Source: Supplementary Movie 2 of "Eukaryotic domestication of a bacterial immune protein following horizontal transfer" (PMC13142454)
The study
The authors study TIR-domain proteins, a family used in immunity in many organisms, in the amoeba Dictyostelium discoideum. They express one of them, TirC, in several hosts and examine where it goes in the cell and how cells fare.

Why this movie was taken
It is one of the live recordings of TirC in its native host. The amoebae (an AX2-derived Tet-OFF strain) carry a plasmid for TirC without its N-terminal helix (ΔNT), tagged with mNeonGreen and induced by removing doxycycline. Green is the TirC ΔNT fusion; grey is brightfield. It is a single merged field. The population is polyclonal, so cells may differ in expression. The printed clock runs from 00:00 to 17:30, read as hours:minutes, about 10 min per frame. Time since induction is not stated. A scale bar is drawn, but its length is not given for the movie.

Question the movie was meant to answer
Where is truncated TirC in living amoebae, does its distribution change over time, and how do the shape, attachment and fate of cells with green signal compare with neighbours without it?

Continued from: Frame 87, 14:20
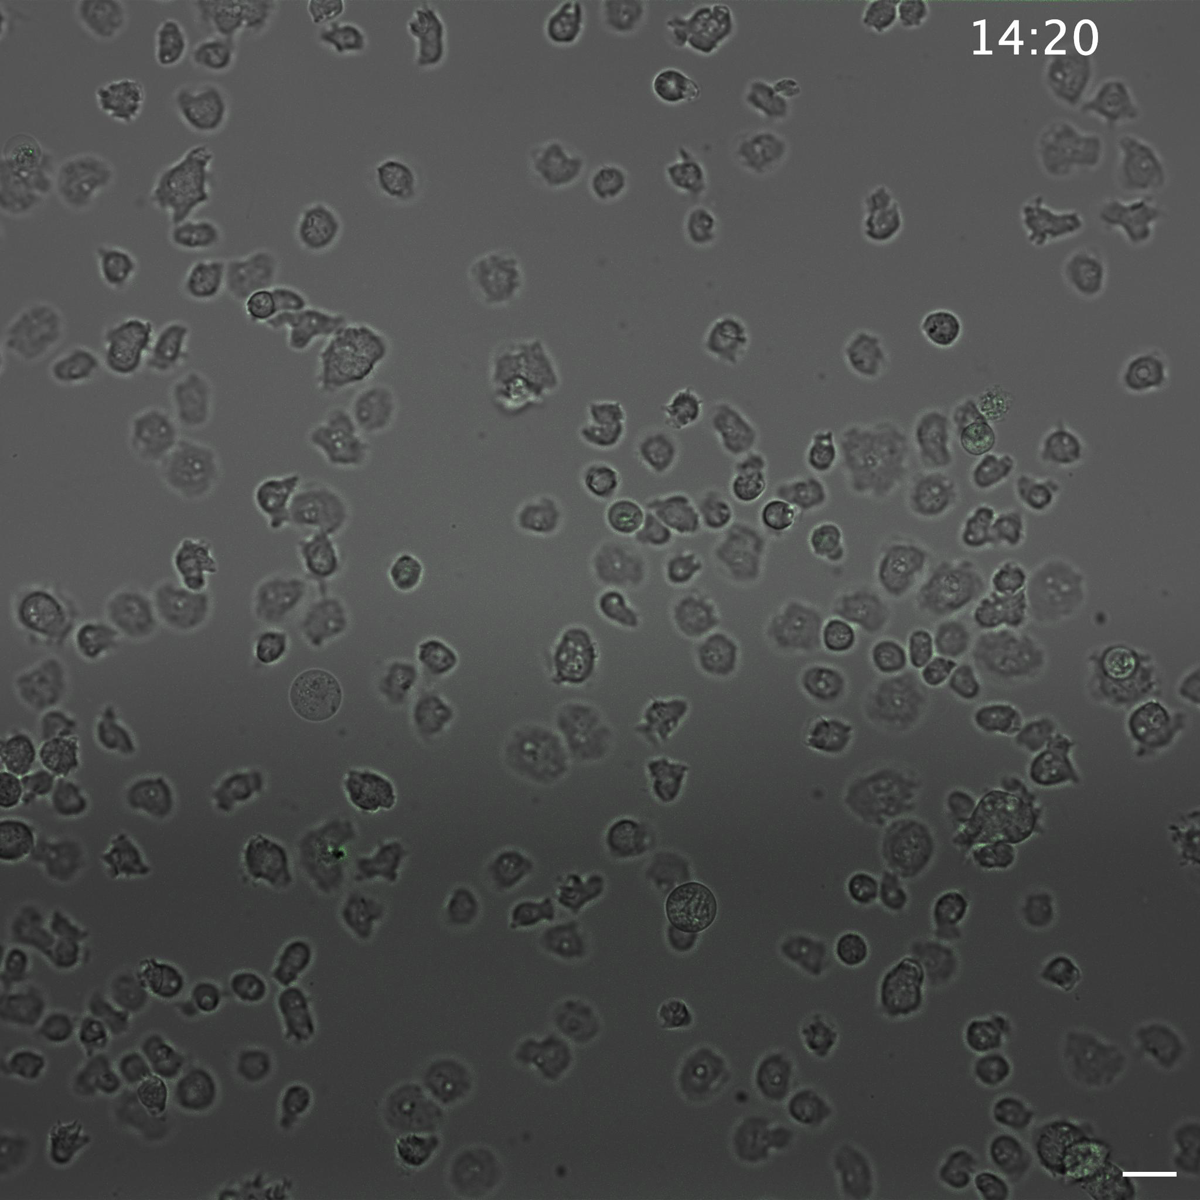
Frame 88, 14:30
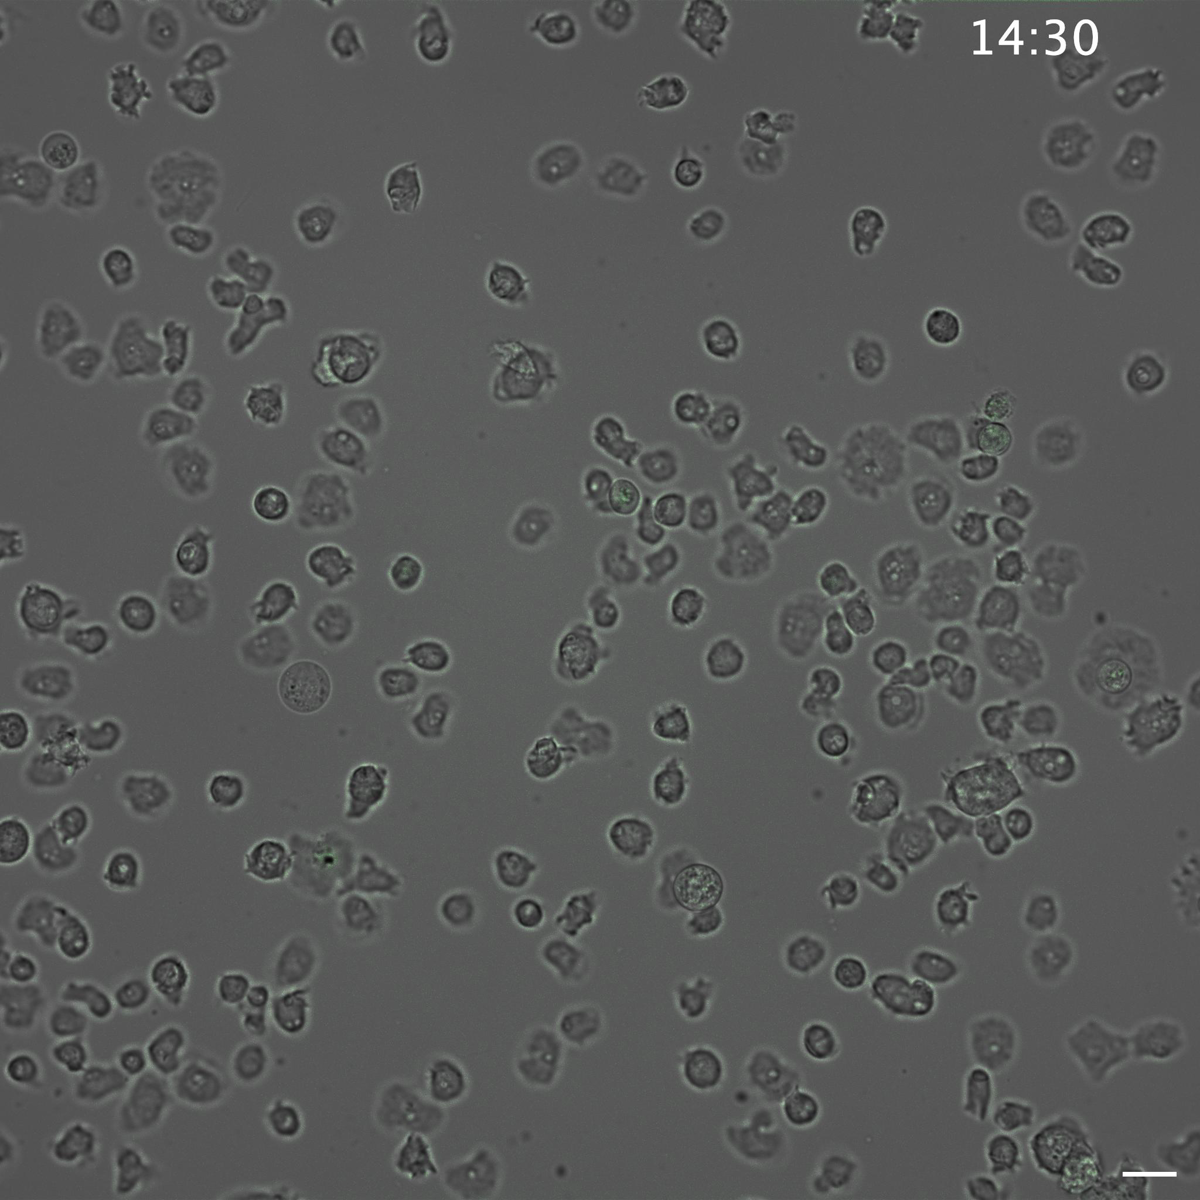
A spread amoeba now has an intact TirC ΔNT-positive cell at its centre, but enclosure is not the best reading. The labelled round cell on the far side of the dense cluster keeps its crisp rim and granular interior, while the amoeba changes in ten minutes from compact and spiky to a broad, flat sheet. An amoeba spreading beneath a loosely attached cell explains this best, because the same round cell lay over the amoeba at 13:40 and was free at its side from 13:50 to 14:10. Engulfment before rupture remains possible in principle. Another faintly labelled round cell, which overlapped an amoeba ten minutes ago, now lies intact beside it, so overlap alone still does not mean uptake.

The large granular mass last noted below now has an angular, spiky edge and has shifted away from some small neighbours. It is therefore probably a living, perhaps multinucleate amoeba rather than a ruptured cell; the original round body's fate remains unclear.

The newly punctate cell of the cluster is now crisp-rimmed and round between neighbours. The flat amoeba spreads again and keeps its dark cargo. The expresser beside the ragged remnant and the large, pale cell remain whole.

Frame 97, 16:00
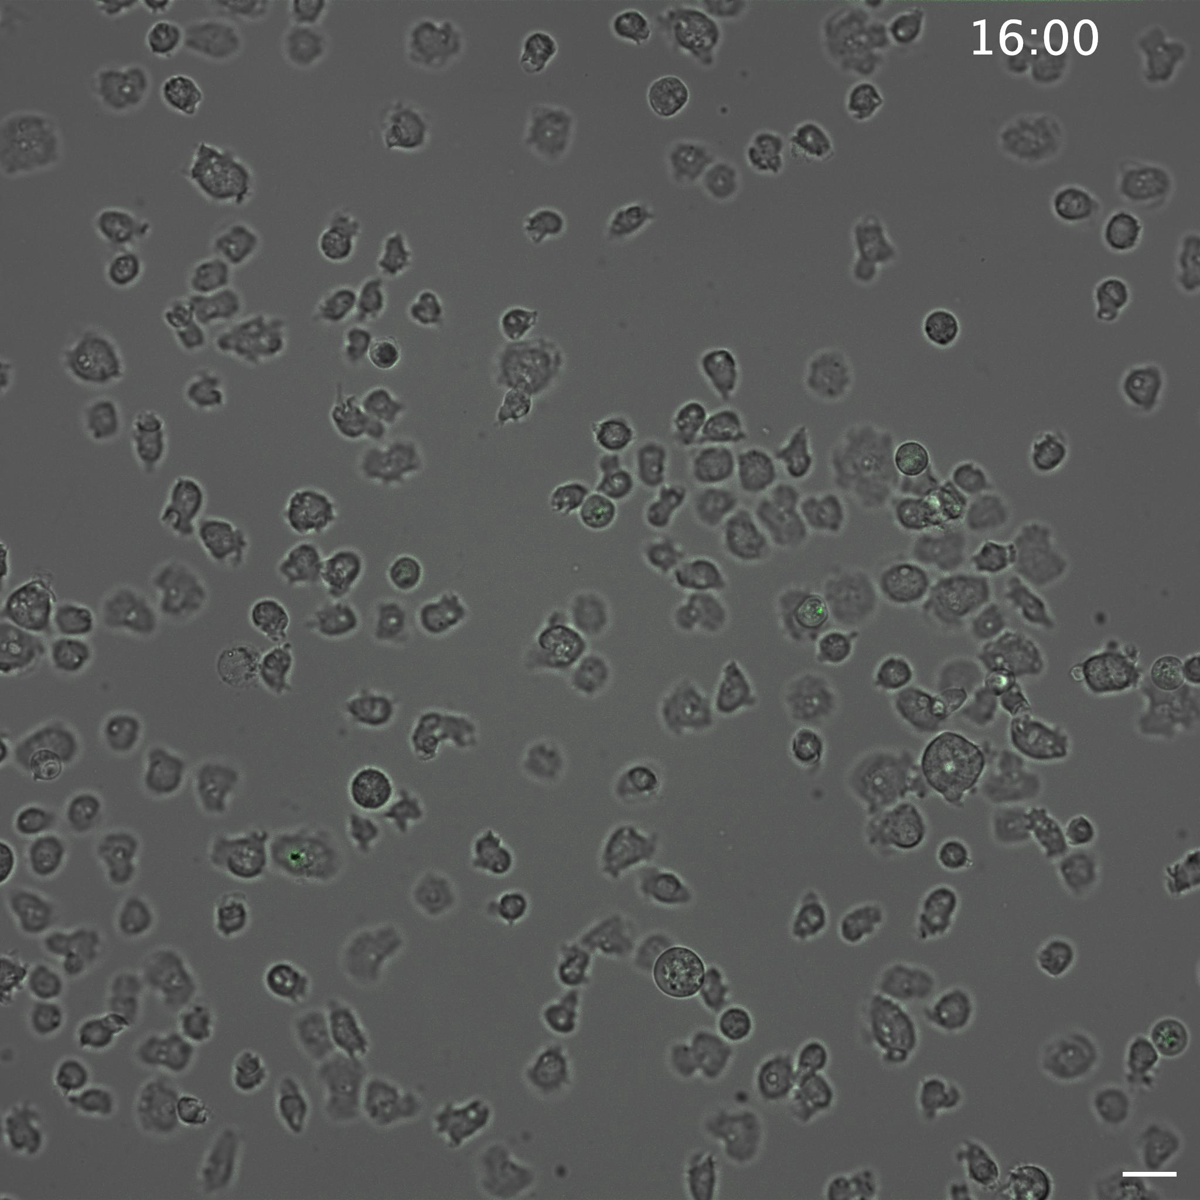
The round TirC ΔNT-positive cell on the flat amoeba was not engulfed: it stays crisp-rimmed while the amoeba changes between flat and compact, and by 16:00 it lies free beside it. The amoeba spread beneath a loosely attached cell.

In the dense cluster a second labelled cell has settled on a flat amoeba. A small, faintly labelled cell with a blunt protrusion was close by at 14:30; at 14:40 a body of about that size lies on the amoeba with a bright patch of fusion. It keeps its own complete rim, pushes out a pointed lobe until about 15:40 and is round by 16:00. A living expresser losing its active shape fits better than debris being digested, although its identity rests on one ten-minute step. The cell that became punctate at 12:50 likewise stays round, with brighter puncta, as neighbours move it.

The large pale cell is whole until 15:30, is overlapped by an amoeba at 15:40 and is a smaller, granular body with a broken rim at 15:50. It has probably ruptured, but shows no fusion signal when alone. The older dark cargo keeps its signal as its carrier elongates. The expresser near the ragged remnant moves several diameters among neighbours yet stays smooth, while the remnant ends up against other amoebae. One large unlabelled amoeba draws in its lobes and is round by 15:20, so rounding alone still does not identify TirC's effect.

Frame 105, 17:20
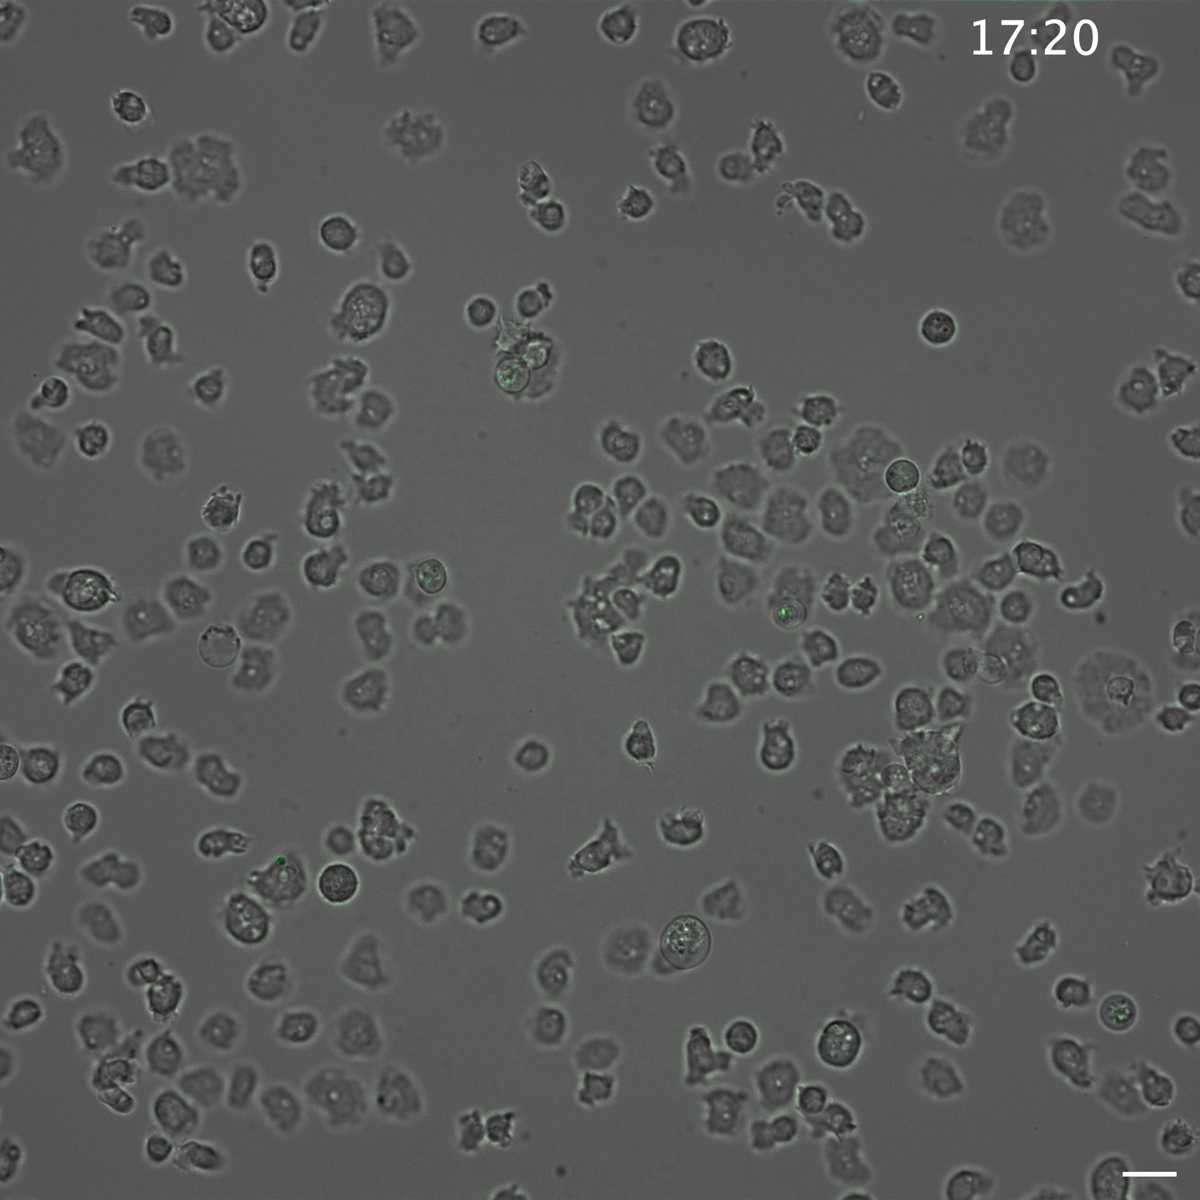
The cargo carrier is less secure evidence for a phagosome than it looked. Its dark TirC ΔNT-positive cargo is central at 16:00, then appears at different margins, and by 17:20 it projects at the cell edge. Cytoplasmic flow could move an enclosed phagosome, but debris stuck to the surface or early egestion would look similar; release is not visible.

In the dense cluster, the small labelled cell on a flat amoeba is fully round, with a thin complete rim and a compact fusion patch, now for over two and a half hours. It shifts from the amoeba's centre to beyond its margin by 17:20, so it rides on the amoeba rather than sitting in a vacuole. The cell that became punctate at 12:50 is carried from the cluster to another amoeba and is still smooth and round at 17:20. The expresser near the lower edge of the field also stays round and punctate, so death is still staggered. Beside the flat amoeba that spread under an expresser, a round cell now adjoins a granular, faintly labelled body; whether the expresser collapsed is unclear.

A large unlabelled cell, round since about 15:20, moves several diameters after amoebae reach it, staying intact, so weak attachment is not unique to expressers. The ruptured pale cell is now a thin-rimmed shell with granules along its edge, probably a dead-cell ghost.

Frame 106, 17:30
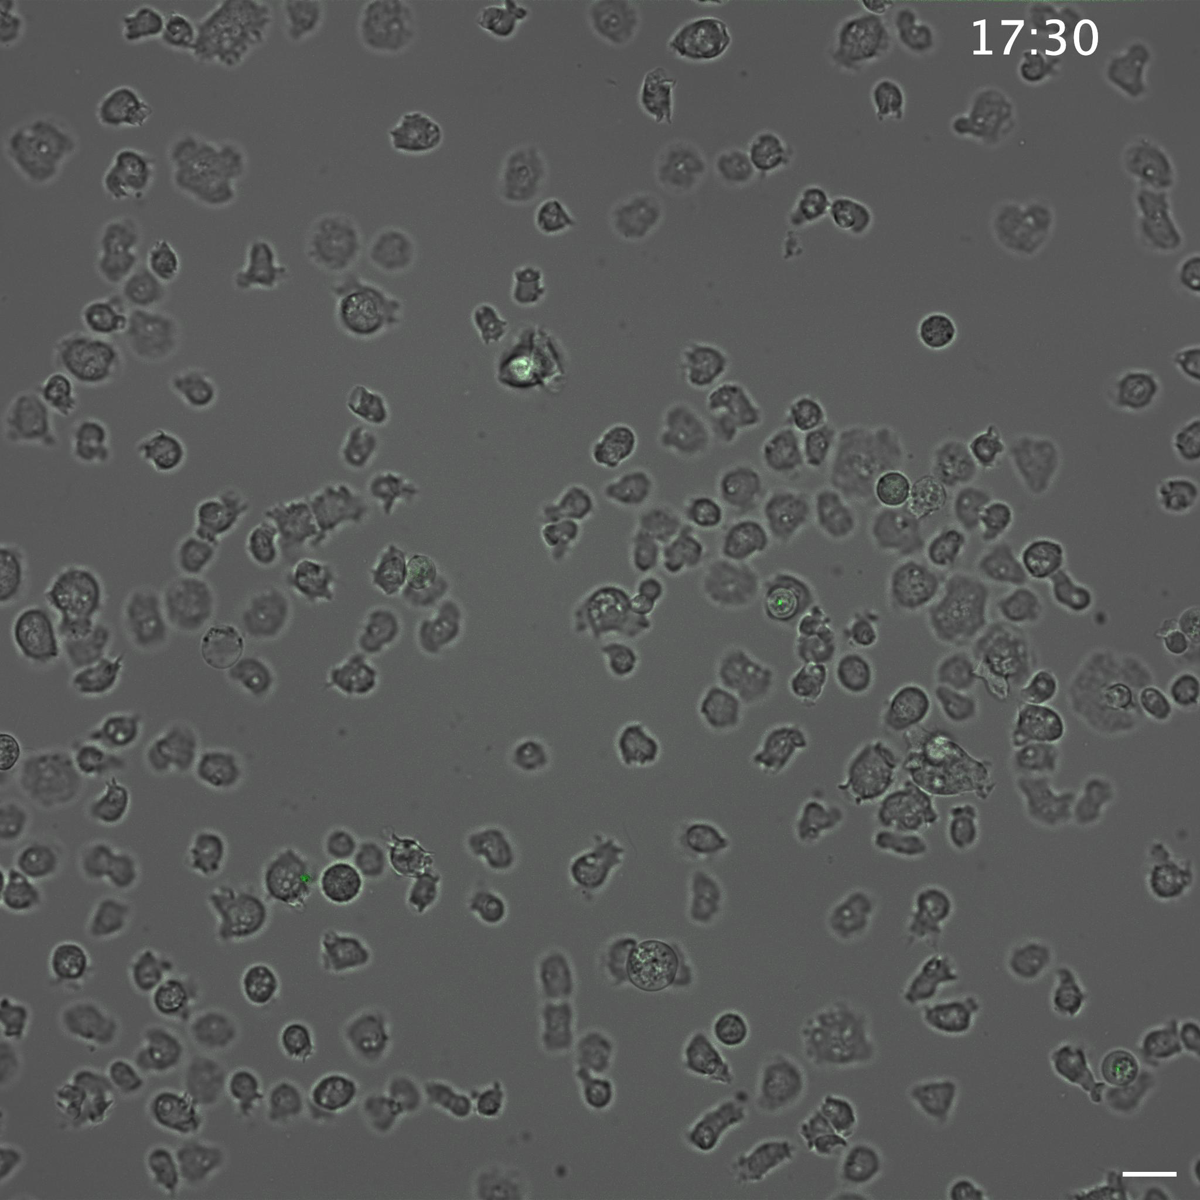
The last ten minutes bring no certain new death. The smooth, punctate TirC ΔNT-positive cell beside the dense cluster is pressed against a spiky amoeba, with another amoeba beneath it, and looks granular with a fainter rim. Earlier ruptured cells shrank and turned ragged at once; this one keeps about its size and some puncta, so overlap or defocus is as likely as collapse.

In the cluster, the amoeba under the small round expresser has drawn in, so that the expresser with its compact patch lies over the amoeba's outline again. Its own rim is still complete, and it lay off the margin ten minutes ago, so this is again overlap, not uptake. The cargo carrier's signal now sits outside its edge, against a dark round cell, favouring surface debris or egestion. The expresser beyond the cluster can no longer be separated from a bright, refractile spot on a contracted, dark amoeba, which already carried a refractile body; engulfment, collapse and lensing cannot be told apart.

The lower expresser shifts about a diameter among neighbours, still round and punctate. The fusion thus remains internal and punctate without lasting rim enrichment, in mostly round, weakly attached cells that fail individually, although neither rounding nor collapse is exclusive to clear expressers.

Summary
Dictyostelium amoebae crawl using actin-driven protrusions and transient grip, and they engulf debris. A minority already carry TirC ΔNT-mNeonGreen at 00:00. The fusion lies in internal puncta that rearrange or gather into patches. Most clear expressers are round and are displaced mainly when neighbours touch them, so they probably have weak traction. One punctate cell still changes outline until 00:40 and is round by 02:00; another lobed amoeba rounds by 12:00 and shows clear puncta from 12:50.

They then fail one at a time. After a long intact phase, a cell loses its smooth outline, usually within one ten-minute frame, probably by membrane rupture. Clear positive cases fall at 02:20–02:30, 03:20–03:30, 05:20–05:50, 06:20–06:30, 08:30–09:10, 10:20–10:30 and 11:00–11:10; weakly labelled cells collapse at 01:10–01:20, 03:40–03:50 and 04:00–04:20. Remnants keep their puncta. Crawling amoebae adhere to many of them and probably take up some, with delays from minutes to hours. By 17:30 there are more cells in the field, by a rough count about a quarter more, and unlabelled amoebae remain active, while fewer clear, intact expressers are left. Death, dilution by unlabelled growth, falling expression or bleaching could all contribute.

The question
The movie answers it partly. Location is fairly clear: the fusion is internal and punctate, without lasting enrichment at the rim (00:00, 04:30, 17:30), although the compartment is unknown. Its distribution fluctuates between puncta and patches with no consistent progression; a patch dispersed before one collapse (09:50–10:30). Clear expressers are rounder and less motile than most neighbours, and several collapse (02:20–02:30, 06:20–06:30, 10:20–10:30). Causation is not shown. An unlabelled amoeba also rounds up (by 15:20), a pale cell without signal ruptures (15:30–15:50), a small weakly punctate round cell resumes crawling (04:40–05:40), some survivors stay intact for hours, and the movie has no uninduced control, full-length TirC, tag-only cells or permeability dye. In another of the study's recordings, whose construct is not stated here, punctate cells stay mostly lobed and attached for 16 hours, so puncta need not go with this rounding. Acquired debris also makes some living amoebae look positive, and round expressers lying on flat amoebae can look engulfed when they are not.

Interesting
1. Puncta persist in ruptured cells (02:50, 06:30–07:00, 11:10). The fusion may be in stable assemblies or on membranes. Retention is fairly certain, its basis is not. FRAP, organelle markers and gentle permeabilisation before and after collapse would separate these.

2. Clearance is slow even after contact: one remnant is touched at 08:30–08:40, left, and held only from 09:20, almost three hours after its collapse (06:30); an earlier one is touched for over an hour before it merges with its neighbour, yet another was picked up within about ten minutes (04:10–04:20). Encounter, adhesion and internalisation may each limit it. I am moderately sure of the delay, less of uptake, since cargo may be stuck outside (17:30). A pH-sensitive debris label, a plasma-membrane marker and 3D imaging would test it.

3. Round expressers stay intact for hours before abrupt collapse, even beside dying partners and sometimes with no cell touching them (06:20–06:30, 11:00–11:10). Impaired adhesion or actin activity may precede a cell-intrinsic threshold, such as energy loss. Signal before or with rounding, then collapse, is clear in one cell followed from 00:00 to 11:10; the mechanism is a guess. Single-cell tracking from induction with F-actin, ATP or NAD+ reporters and a permeability dye, compared with a catalytic mutant, would test it.

